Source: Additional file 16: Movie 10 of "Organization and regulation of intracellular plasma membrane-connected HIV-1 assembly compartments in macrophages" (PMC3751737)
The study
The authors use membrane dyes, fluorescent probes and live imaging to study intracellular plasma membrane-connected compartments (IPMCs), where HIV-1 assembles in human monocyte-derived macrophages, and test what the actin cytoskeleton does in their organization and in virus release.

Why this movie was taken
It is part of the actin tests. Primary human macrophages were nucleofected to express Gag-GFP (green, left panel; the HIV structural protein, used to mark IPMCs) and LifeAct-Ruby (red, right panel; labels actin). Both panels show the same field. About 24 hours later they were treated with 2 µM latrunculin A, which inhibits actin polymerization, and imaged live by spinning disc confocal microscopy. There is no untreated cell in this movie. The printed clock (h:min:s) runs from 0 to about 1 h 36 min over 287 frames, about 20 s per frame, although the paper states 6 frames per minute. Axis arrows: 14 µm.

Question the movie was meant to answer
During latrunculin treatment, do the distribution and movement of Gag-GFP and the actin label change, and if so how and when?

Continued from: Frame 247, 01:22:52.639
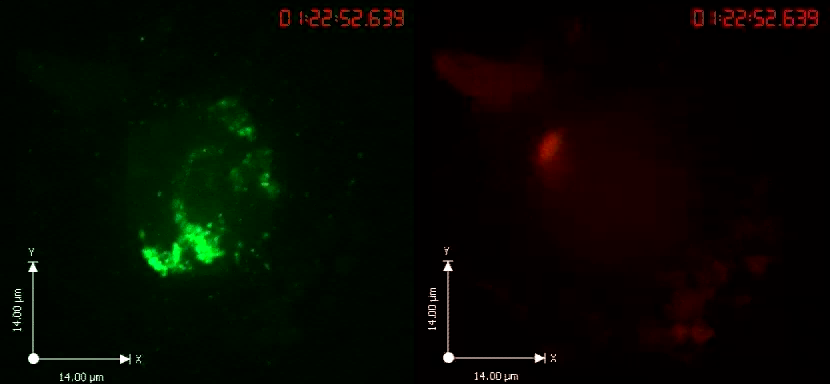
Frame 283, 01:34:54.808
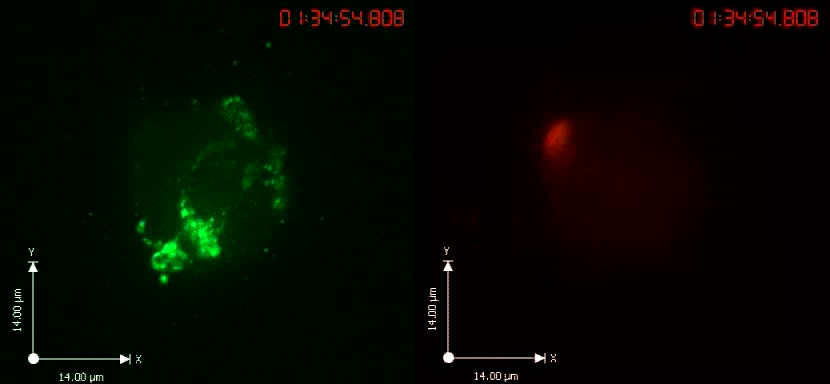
The macrophage's Gag pockets are still flexible and mobile after 90 minutes with little visible filamentous actin. The cup beside the dense lobe puts out a tail about 4 µm long within about two minutes, by about 87 min; the tail then shortens to a single round spot by 95 min. Its side arm curls and breaks into puncta, while the cup closes into a foamy ring about 5 µm across. A stretched membrane tubule beading or rounding up is probable, although tilting out of plane could contribute. Near 92 to 93 min a faint beaded thread about 5 µm long runs from the dense lobe nearly to the side-branch Gag across the Gag-poor region, hinting that separated pockets may remain linked.

The LifeAct tongue dims with its tip in place and disappears by 91 min, as the opposite flank's rim and many Gag specks also fade, so rising focus is likelier than retraction. The cap persists at about 5 µm with a steady signal, so its earlier dimming has not continued into loss.

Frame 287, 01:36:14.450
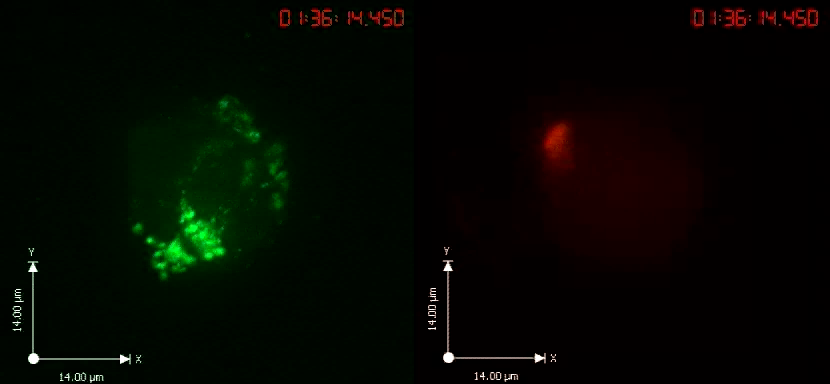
The macrophage's Gag assembly changes little in these last 80 seconds, apart from small pocket movements. The foamy piece stays beside the dense lobe across a narrow gap, and its largest ring becomes less open by the end. The round spot left from its tail briefly stretches near 95.5 min, then rounds and dims. Scattered Gag specks fade in the final frame, so a focus rise probably explains part of this. A faint beaded strand still leaves the dense lobe but does not visibly reach the other Gag pieces, so their connection stays unproven.

The LifeAct cap holds at about 5 µm, and a faint marginal patch only flickers. No ventral bands return, though focus is again high.

Over the whole movie, marginal LifeAct foci thin out between about 5 and 10 min, the ventral bands collapse to a remnant by 13 min and are gone by 17 min. The Gag pockets start to loosen at about 11 to 14 min, yet Gag stays central. That timing fits actin helping to shape the compartment rather than being its sole anchor. Without an untreated cell, ordinary pocket dynamics cannot be excluded.

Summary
Gag multimerizes on the inner face of the plasma membrane, and in macrophages much of it gathers on deep pockets, some connected to the surface, whose coat may contain β2 integrins and cytoskeletal linker proteins [PMC3726685]. At the start, this cell held Gag in a dense lobe and facing arc, about 19 µm end to end. LifeAct marked podosome-like ventral foci, which came and went with focus and were last sharp at 9:53.

Ventral Gag specks show when the underside is in focus. Compared at those times, strong marginal LifeAct foci fell to about a quarter between 4:44 and 9:53; by 12:57 only a central clump about 6 µm across was left, and by 17:20 no ventral foci remained. The Gag compartment loosened from about 11 to 14 min and by 29 min was separate, rounder pieces spanning about 28 µm. LifeAct signal gathered in marginal lobes, joined by a thin low rim, which shifted along the edge. A crescent beside the cell body (from 45 min) condensed by about 55 to 63 min into a cap that persisted. Gag pockets kept changing shape locally. By 96 min the dense lobe was a cluster of puncta, with Gag still around the central body.

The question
Partly answered. The actin label clearly changes: ventral foci (4:44 to 9:53) are lost by 17 min and replaced by marginal lobes and a cap. Because ventral Gag specks were in view at 17, 19, 25, 30 and 42 min without any ventral foci, this is real loss and not focus. Gag distribution changes too, from a compact assembly to separated pieces that stay around the cell centre. Gag movement changes less clearly: outside the saturated lobe, change in the Gag pattern over one minute roughly doubles at 10 to 20 min, then eases to about one and a half times its starting level, but focus jitter may add to this and 20-second changes hardly rise. In two untreated Gag-GFP macrophages from the same study, Gag stayed about as compact for 37 and 66 min, which makes the spreading here less likely to be ordinary, though they are other cells and pockets moved in them too. Unmarked drug addition and a single treated cell leave the cause unproven.

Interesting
1. A lasting LifeAct cap. It lies beside the central body in a sector with little Gag, keeps about 5 µm in length, brightens until about 70 min, then dims by about a third and steadies. It could be filaments gathered by myosin that resist latrunculin; in HeLa cells, latrunculin-treated cortical actin forms nodes or asters containing myosin II and filamin A [PMC5708734]. Its persistence is clear; its nature is uncertain. Phalloidin and myosin II staining, with and without blebbistatin, would test this.

2. Gag pockets part and meet again. A piece shed from the dense lobe near 45 min closed its gap by 75 min, and a beaded thread briefly ran from the lobe toward the side-branch Gag near 92 to 93 min. Hidden membrane links may persist; in infected macrophages, compartments can fuse and their surface connections can be transient [PMC3726685]. I am moderately sure of the contacts but unsure of continuity. A membrane-impermeant dye, photobleaching recovery or serial-section electron microscopy could test it.

3. Mobile marginal lobes. One slid about 12 µm between 37 and 43 min, while a sharp LifeAct spot stayed put until about 41 min. Faint Gag in some lobes suggests thick cytoplasm, perhaps driven by pressure beneath a weakened cortex. The movement is fairly certain; the mechanism is a guess. A soluble volume marker, z-stacks and myosin inhibition would help.

